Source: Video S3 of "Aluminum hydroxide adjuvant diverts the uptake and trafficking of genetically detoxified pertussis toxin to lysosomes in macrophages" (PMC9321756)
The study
The authors use cultured mouse (RAW 264.7) and human (U-937) macrophage-like cells to examine how cells interact with particles of the adjuvant aluminium oxy-hydroxide (AlOOH), and how adsorption to AlOOH affects a detoxified pertussis toxin antigen.

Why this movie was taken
It is part of the basic description of cells and antigen-free particles, using labelled particles that can be told apart from cell structures. RAW cells stably express LifeAct-RFP, which marks F-actin (grey). AlOOH particles are green; the on-screen label says they carry dextran-Alexa Fluor 488, although the supplementary legend says lumogallion. No inhibitor or opsonin is mentioned. Cells were incubated with particles for 5 min at 37 °C before imaging. Left panel: the wider field, with a white box; right panel: the boxed area enlarged. Each frame is a single confocal section, taken every 10 s; the printed clock runs from 00:00:00 to 00:16:40 h. Scale bars: 5 µm (left), 1 µm (right).

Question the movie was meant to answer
How do the actin-rich cell surface and the adjuvant particles behave relative to each other over time?

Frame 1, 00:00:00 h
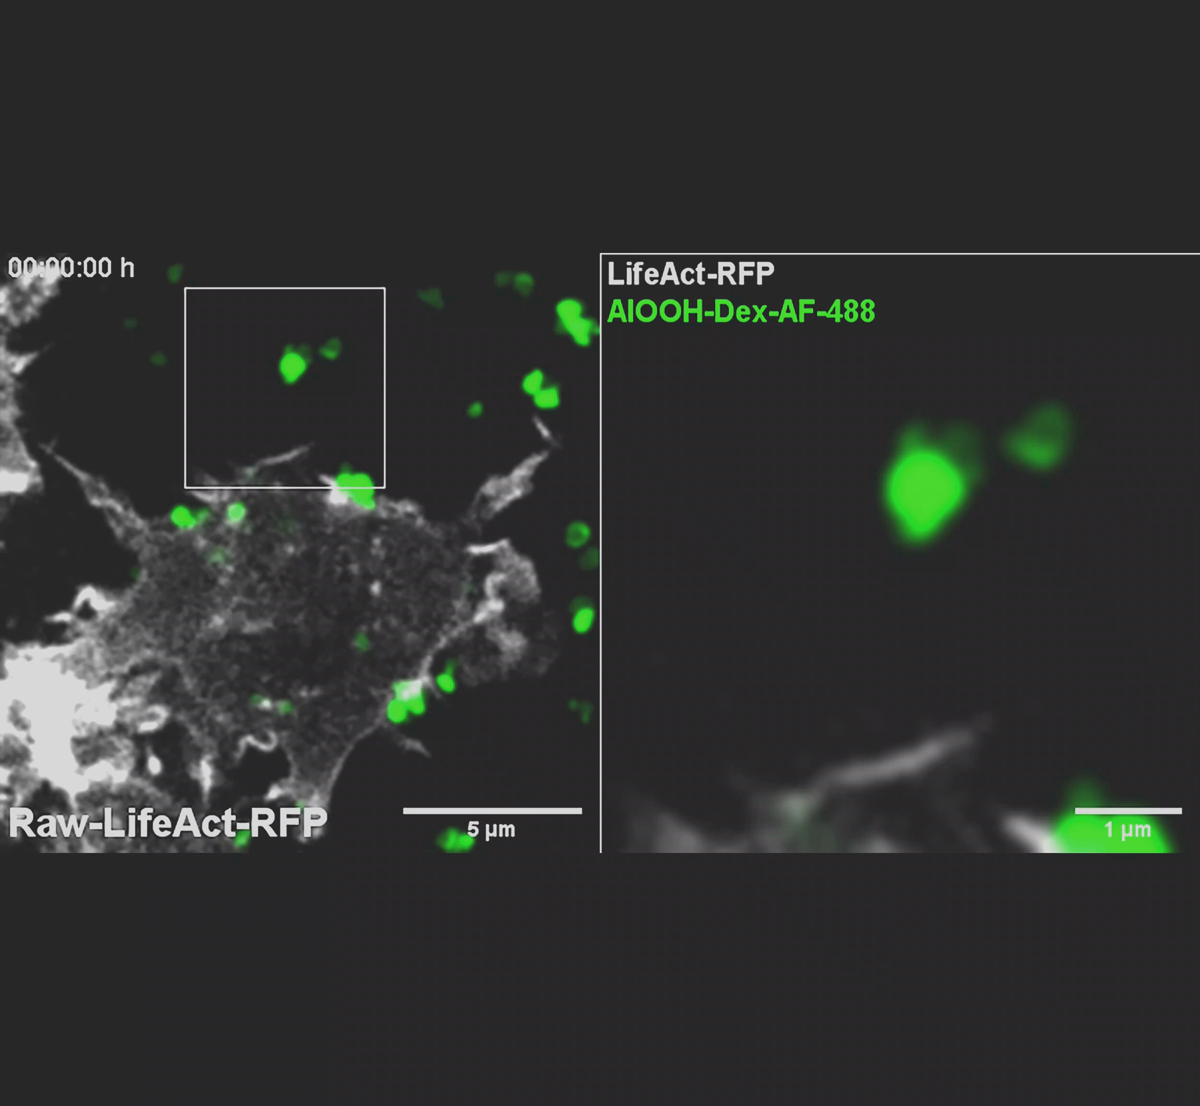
A RAW macrophage is exploring its surroundings with an actin-driven surface, amid aluminium oxy-hydroxide particles it can capture without any added opsonin. LifeAct-RFP reports F-actin: a dim mesh across the cell body, brighter folds that are probably ruffles along one flank, and tapering or thin protrusions reaching past the margin. In macrophages generally, polymerisation at filament tips pushes filopodia and ruffles outward. Surface receptors or direct adhesion hold a particle, and actin retrograde flow, often with myosin, can draw it in for a phagocytic cup to enclose.

After 5 min of exposure, the cells and particles are already at mixed stages of contact. Several clusters sit against the margin, and LifeAct is bright beside the one at the edge of the boxed area, consistent with local actin assembly or a pre-existing fold. Other particles lie within the cell outline, but one confocal section cannot show whether they are internalised. Many remain off the cell.

The enlarged area tests the step before contact. A slender protrusion, probably a filopodium or a ruffle edge cut by the section, ends about 2 µm from a particle aggregate just under 1 µm across. No actin link is visible, though one could lie out of plane. The question is whether the cell reaches the particle, or the particle drifts to the cell, and what actin does next.

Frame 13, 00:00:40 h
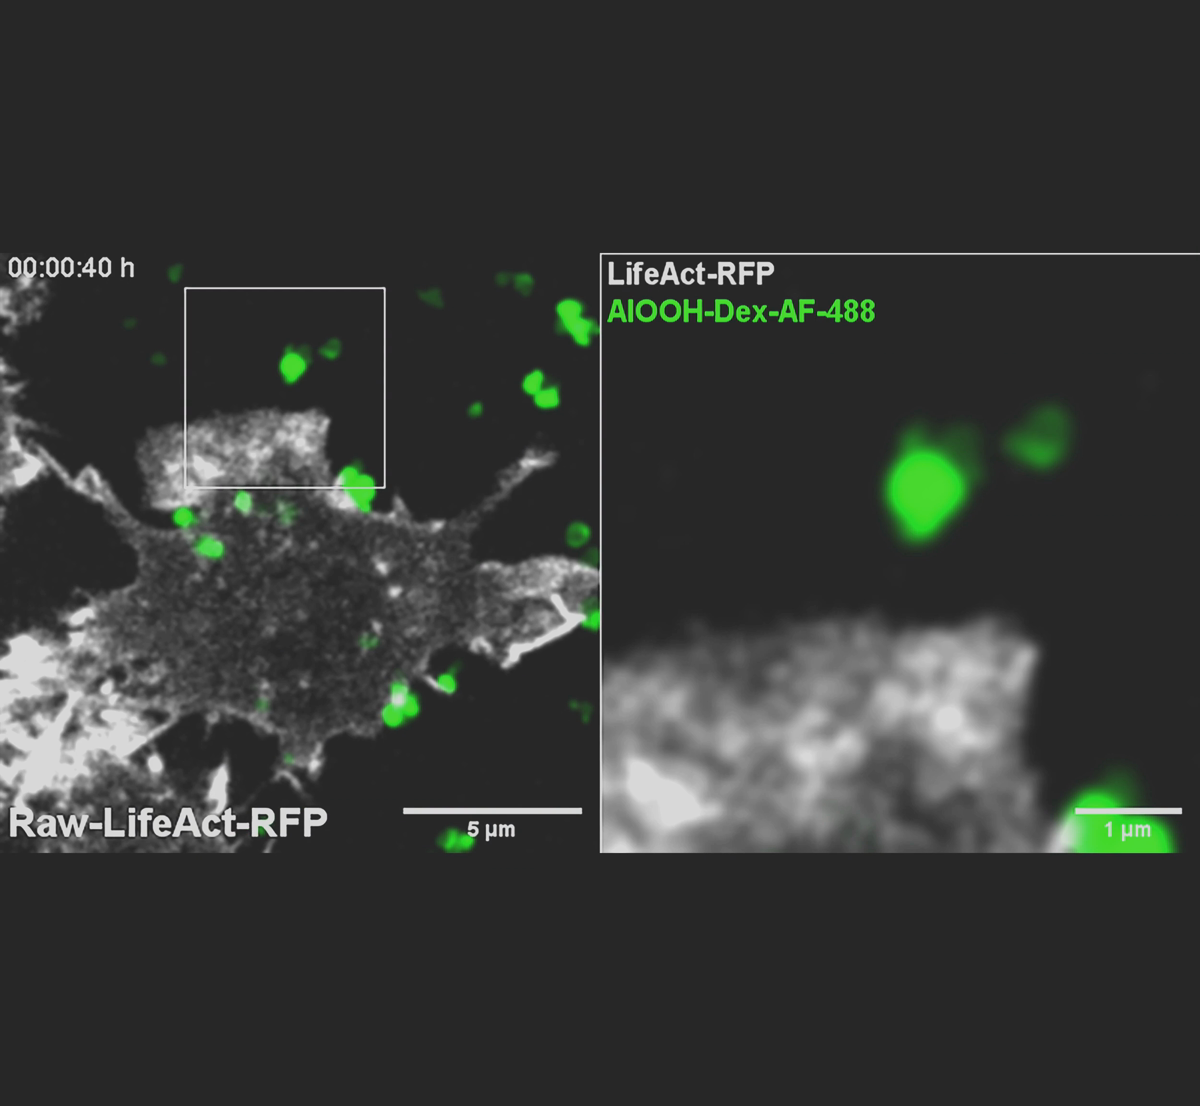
The macrophage has spread a broad lamellipodium toward the stationary aggregate, so here the cell is closing the distance. Within about 20 s the slender protrusion fades and an actin-rich sheet about 5 µm wide appears in its place, which favours a ruffle edge over a filopodium. LifeAct then brightens across the sheet as it advances, quickly at first and more slowly by 40 s, leaving a gap of roughly 0.7 µm. Part of the sudden appearance may be a raised ruffle folding down into the confocal section.

In other macrophages, Rac activates WAVE and Arp2/3, and the resulting branched actin pushes such sheets outward. The mottled LifeAct probably reflects uneven filament density or folds.

Attraction to this particle is not shown: the sheet is far wider than its target, and another ruffle spreads from a different flank, where it now meets a particle. Constitutive ruffling that sweeps the surroundings would explain both.

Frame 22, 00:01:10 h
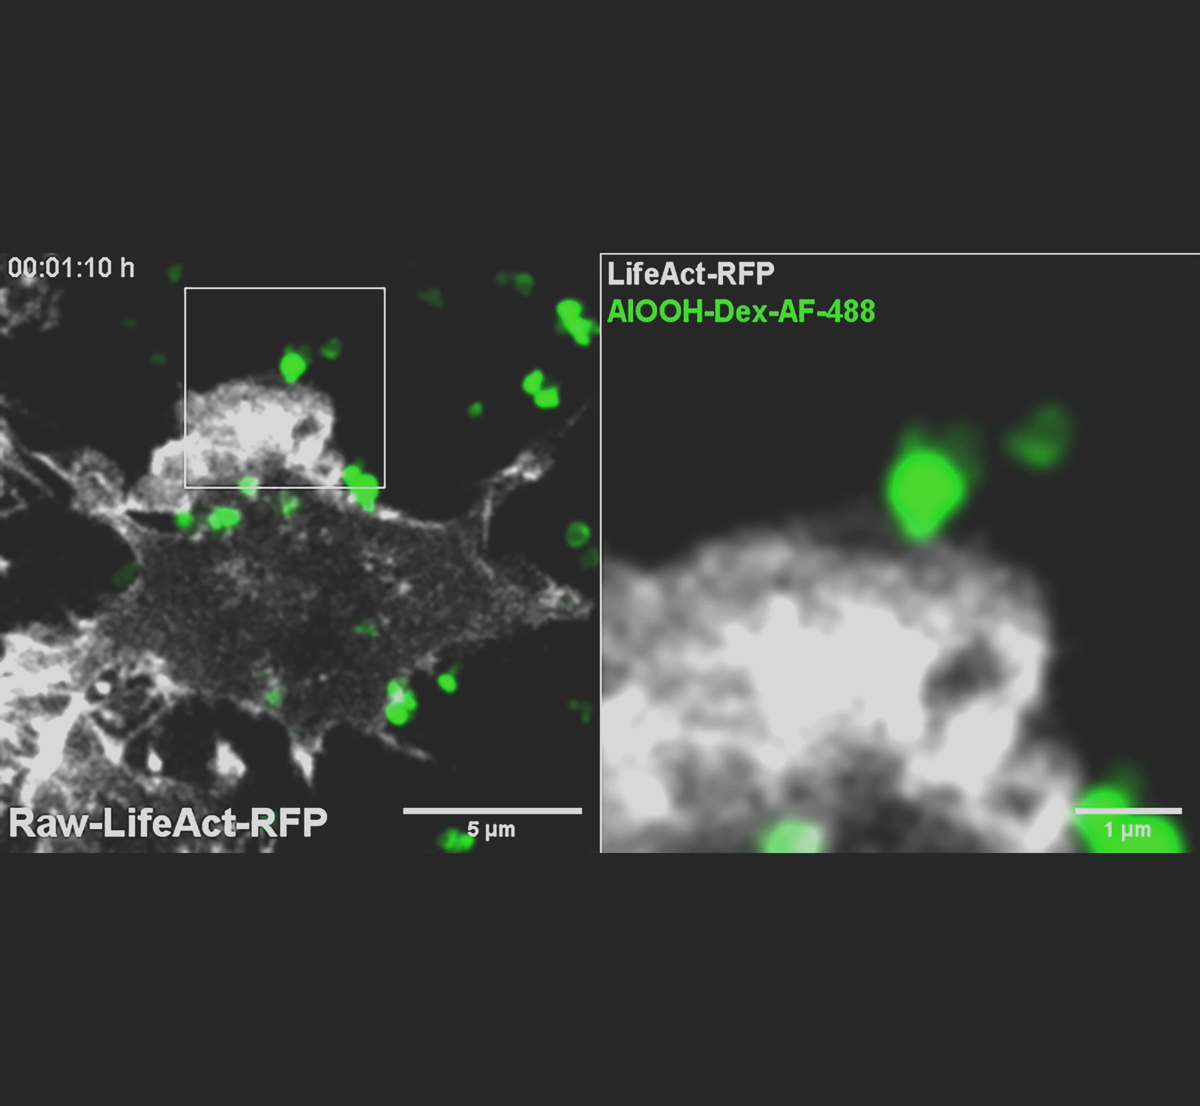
The macrophage's lamellipodium has now reached the aggregate, which has not moved, so the cell made this encounter by extending. The edge paused near the 40 s position, then advanced, mostly after 50 s, closing the remaining gap by 70 s. At this resolution, overlap shows apposition but not adhesion.

F-actin builds up strongly in the sheet before contact, mainly behind a dimmer leading band. This is therefore not a response to touching the particle. It probably reflects branched assembly plus the sheet thickening or folding back. The dark pocket with an actin-rich rim at one corner could be a ruffle curling over, perhaps a macropinocytic cup. No actin cup yet surrounds the aggregate.

On the other flank, the broad ruffle narrows to a thin protrusion. The particle at its edge shifts about 0.8 µm cellward by 60 s, then is lost from the section. The ruffle may have dragged or nudged it, but this particle was already creeping by about 0.1-0.2 µm every 10 s before the ruffle met it, and the ruffle tip is still extended when it moves. It is therefore probably loosely held, and attachment to the cell is not shown.

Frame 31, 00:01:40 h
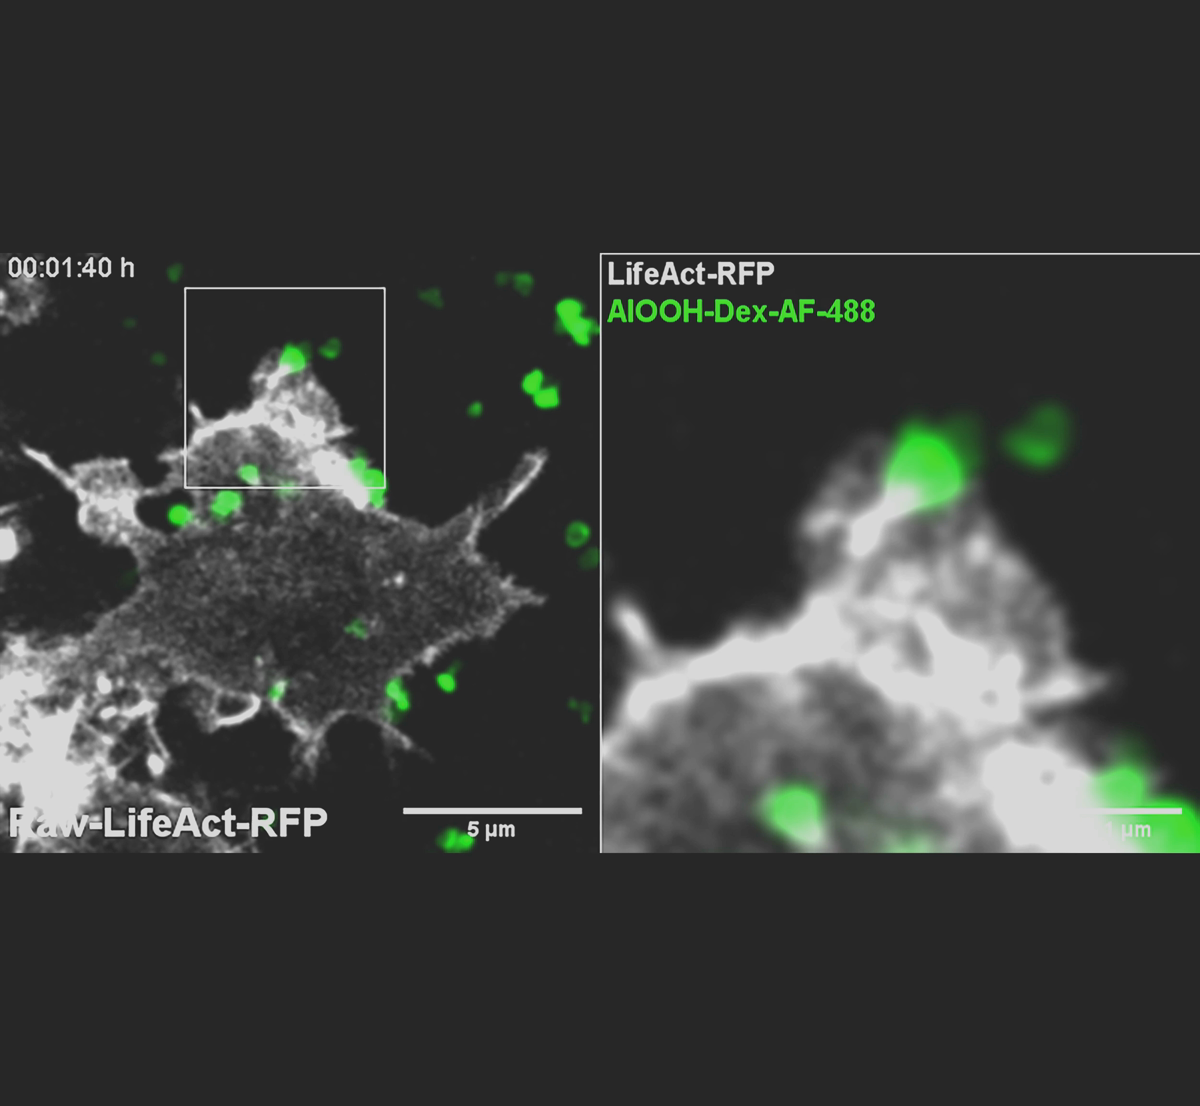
The macrophage keeps its protrusion at the aggregate while withdrawing much of the surrounding sheet, so a broad sweep is becoming a local contact. The margin overlaps the particle by 80 s. By 90 s one side of the sheet has collapsed by roughly 1 µm into a dense F-actin band, probably compacted by folding, retrograde flow or myosin contraction. A lobe then advances along the particle's side, and by 100 s a bright actin strand runs to its base.

This persistence, with new actin at the contact, favours adhesion and local signalling to actin assembly. A fold passing under the particle remains possible, since part of the sheet away from it also persists. The cell is not yet pulling the particle in: the aggregate shifts about 0.2 µm outward while its neighbour stays still, perhaps a push or tilt. No closed cup is visible.

F-actin also becomes dense beside the cluster already at the margin, either an uptake response or collapsed ruffle. The dark pocket disappears, leaving macropinocytosis unproven.

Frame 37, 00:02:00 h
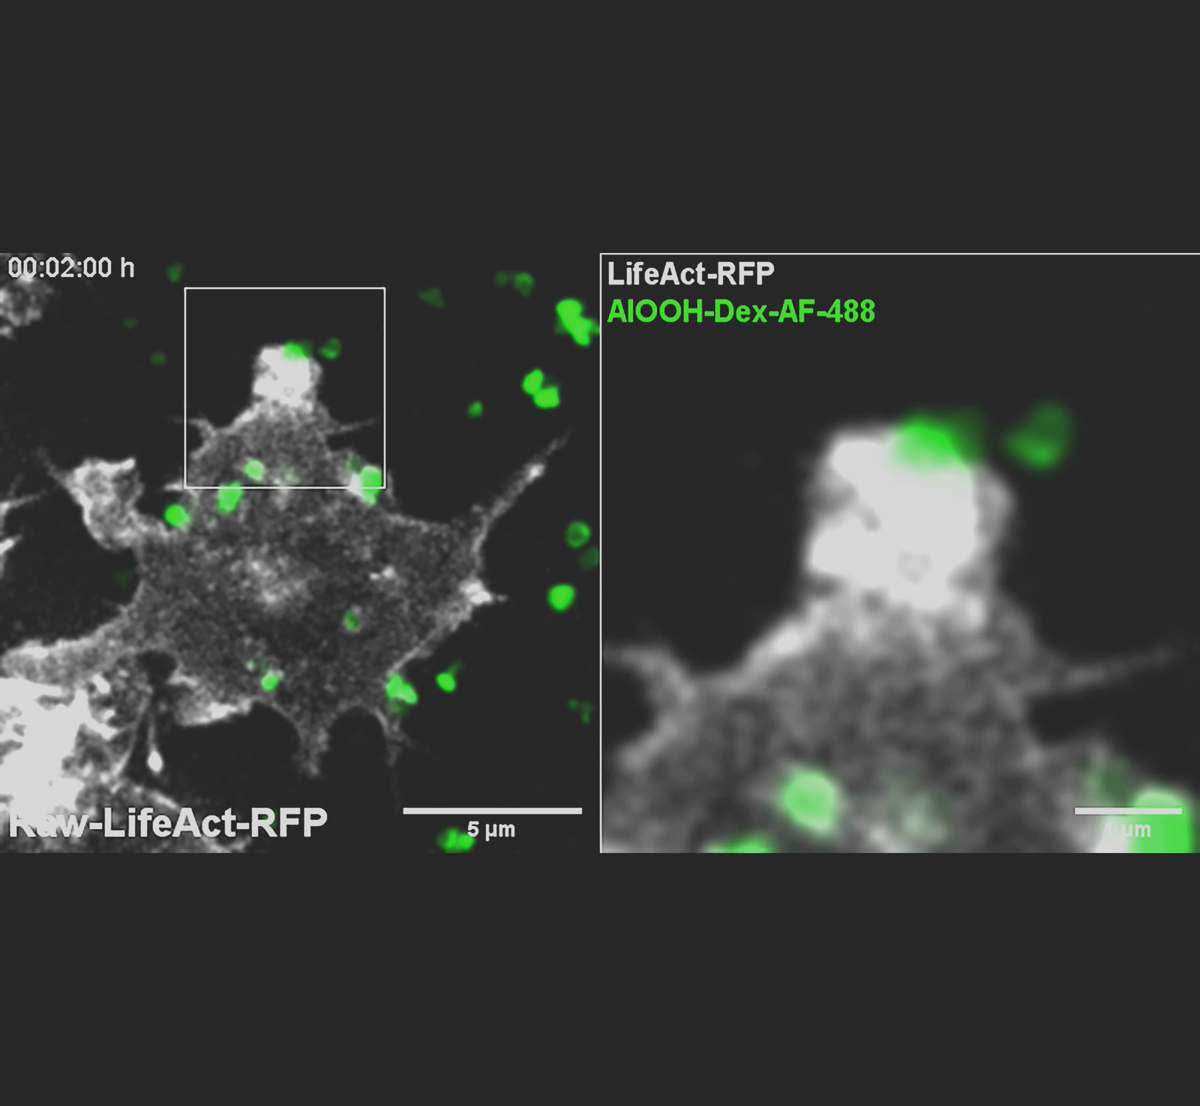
The macrophage is concentrating its F-actin at the particle contact while the surrounding sheet thins and narrows. By 110 s dense actin links the base of the protrusion to the particle. By 120 s it forms a block almost 2 µm wide at the tip, and the base has dimmed to an ordinary cortical mesh. Retrograde flow alone would carry actin away from the tip, so local assembly at the contact with disassembly behind probably contributes. A fold rolling outward could look similar.

The contact now resembles an early, lopsided phagocytic cup: actin reaches along one side of the particle, and its cellward half disappears into the LifeAct signal. Saturated LifeAct may simply hide it, or membrane may cover it out of plane. The particle's outer edge has not moved inward, so neither pulling nor uptake is shown.

Beside the marginal cluster, the dense actin largely disperses within 20 s. That fits a collapsing ruffle, though actin disassembly after engulfment would look similar. On the other flank, a particle that is probably the one lost from the section earlier reappears about 1.5 µm beyond the withdrawn margin, so the cell did not keep hold of it.

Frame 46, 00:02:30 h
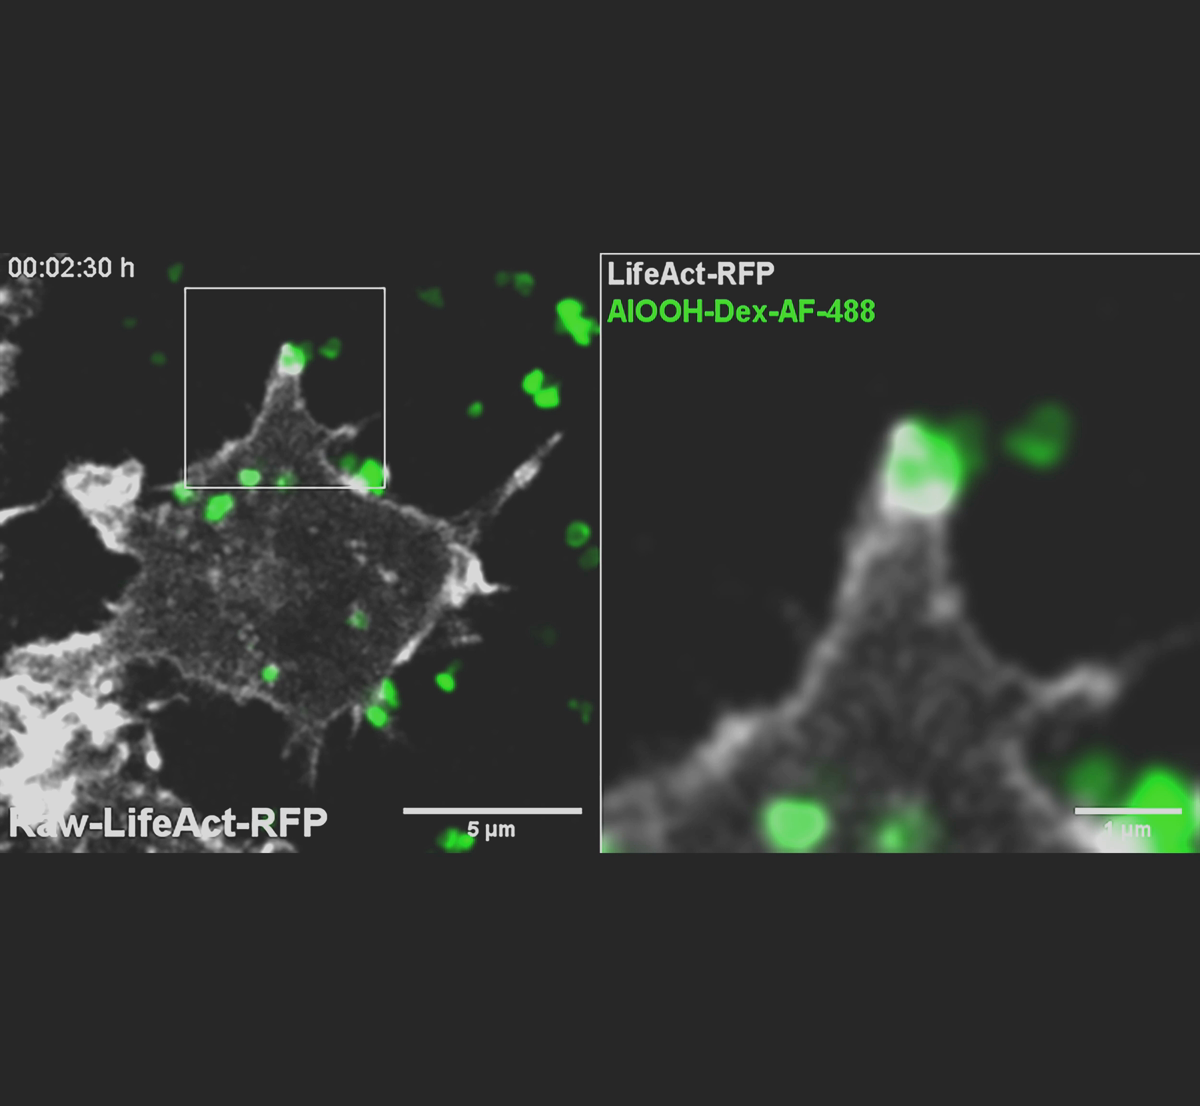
The macrophage is shedding nearly all of the protrusion except its hold on the particle. The actin block breaks down to an oblique band by 130 s and a dense cap by 140 s; by 150 s a concave-sided stalk, about 0.7 µm wide beneath the particle, carries F-actin around one side and the base. The flanks retract while the tip stays put, which strengthens the case for adhesion, though the tip could also be held by the substrate. The shape suggests tension from cortical actomyosin pulling against that anchor.

Most of the block was therefore transient ruffle actin; the actin outlasting it at the contact is a better candidate for a phagocytic cup, still open outward. The particle's cellward half reappears with its outer edge almost unmoved, so bright LifeAct had probably hidden it. It has not yet been pulled in.

The retreating margin also leaves the marginal cluster largely outside in this section, arguing against my suggestion that its earlier actin loss followed engulfment.

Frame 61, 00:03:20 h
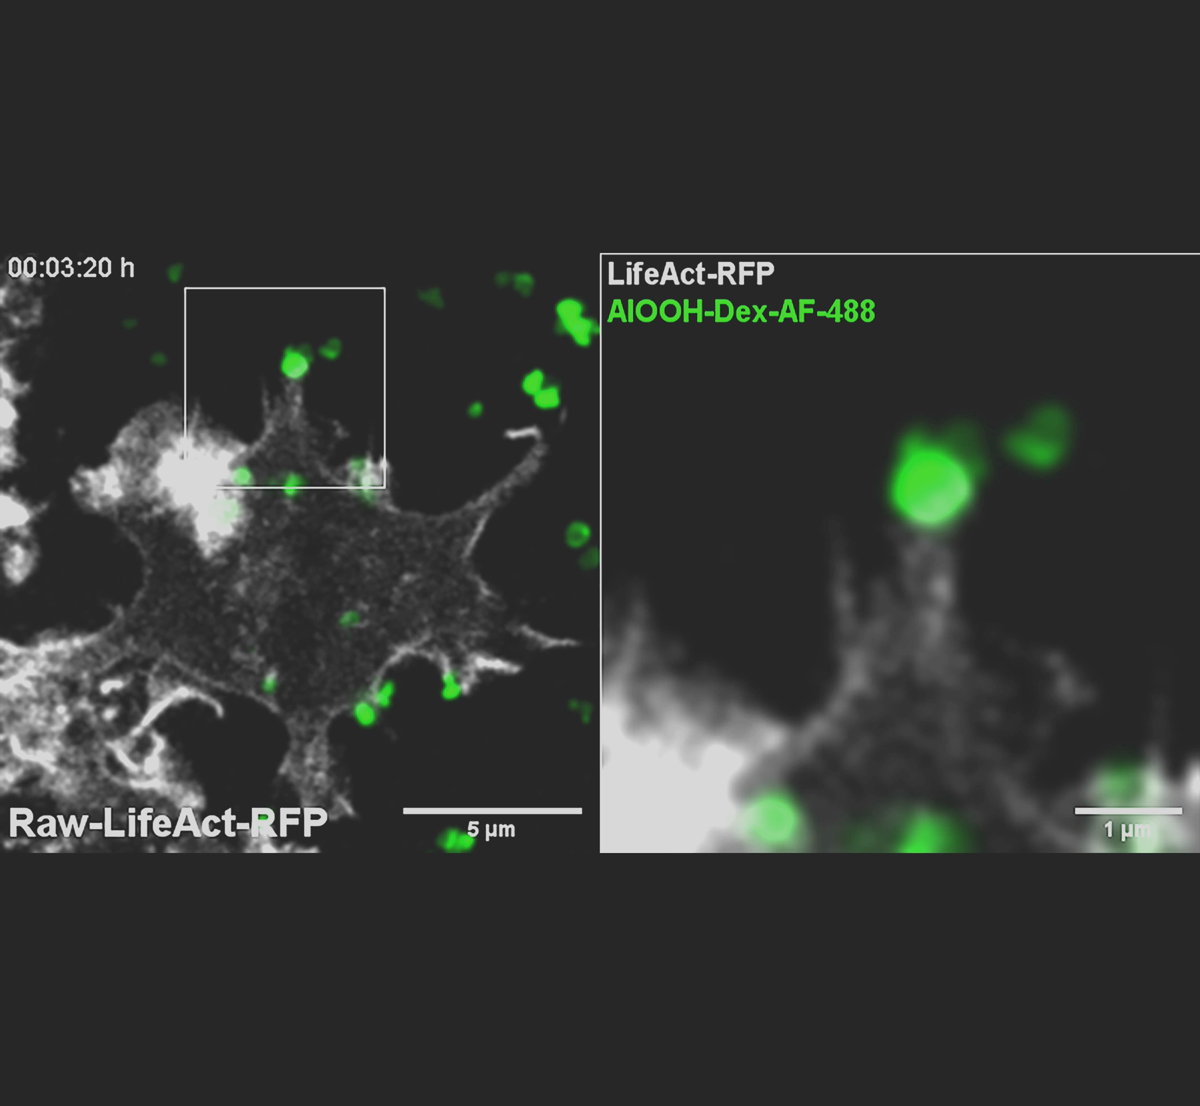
The macrophage keeps its tether to the particle but dismantles most of the dense actin at the contact. F-actin first brightens down the stalk by 170 s and gathers into a collar beneath the particle at 180 s; by 190 s a cap remains at the base, and by 200 s it has largely gone, leaving a dim stalk about 0.5 µm wide. My candidate cup was therefore also transient. Actin does clear from closing phagosomes in other macrophages, but a stalled cup or a cap leaving the section would look similar. As the cap disappears, the particle settles about 0.15 µm cellward, which only returns it to where it sat before contact. This looks like release of the earlier outward push rather than net pulling, and uptake is unproven.

Actin assembly now dominates elsewhere. A saturated ruffle fans out from one flank and masks particles there, another flares and collapses, and a protrusion reaches a previously separate particle. These independent cycles favour constitutive ruffling. F-actin also surrounds the dimmed marginal cluster, consistent with a cup or an overlying fold.

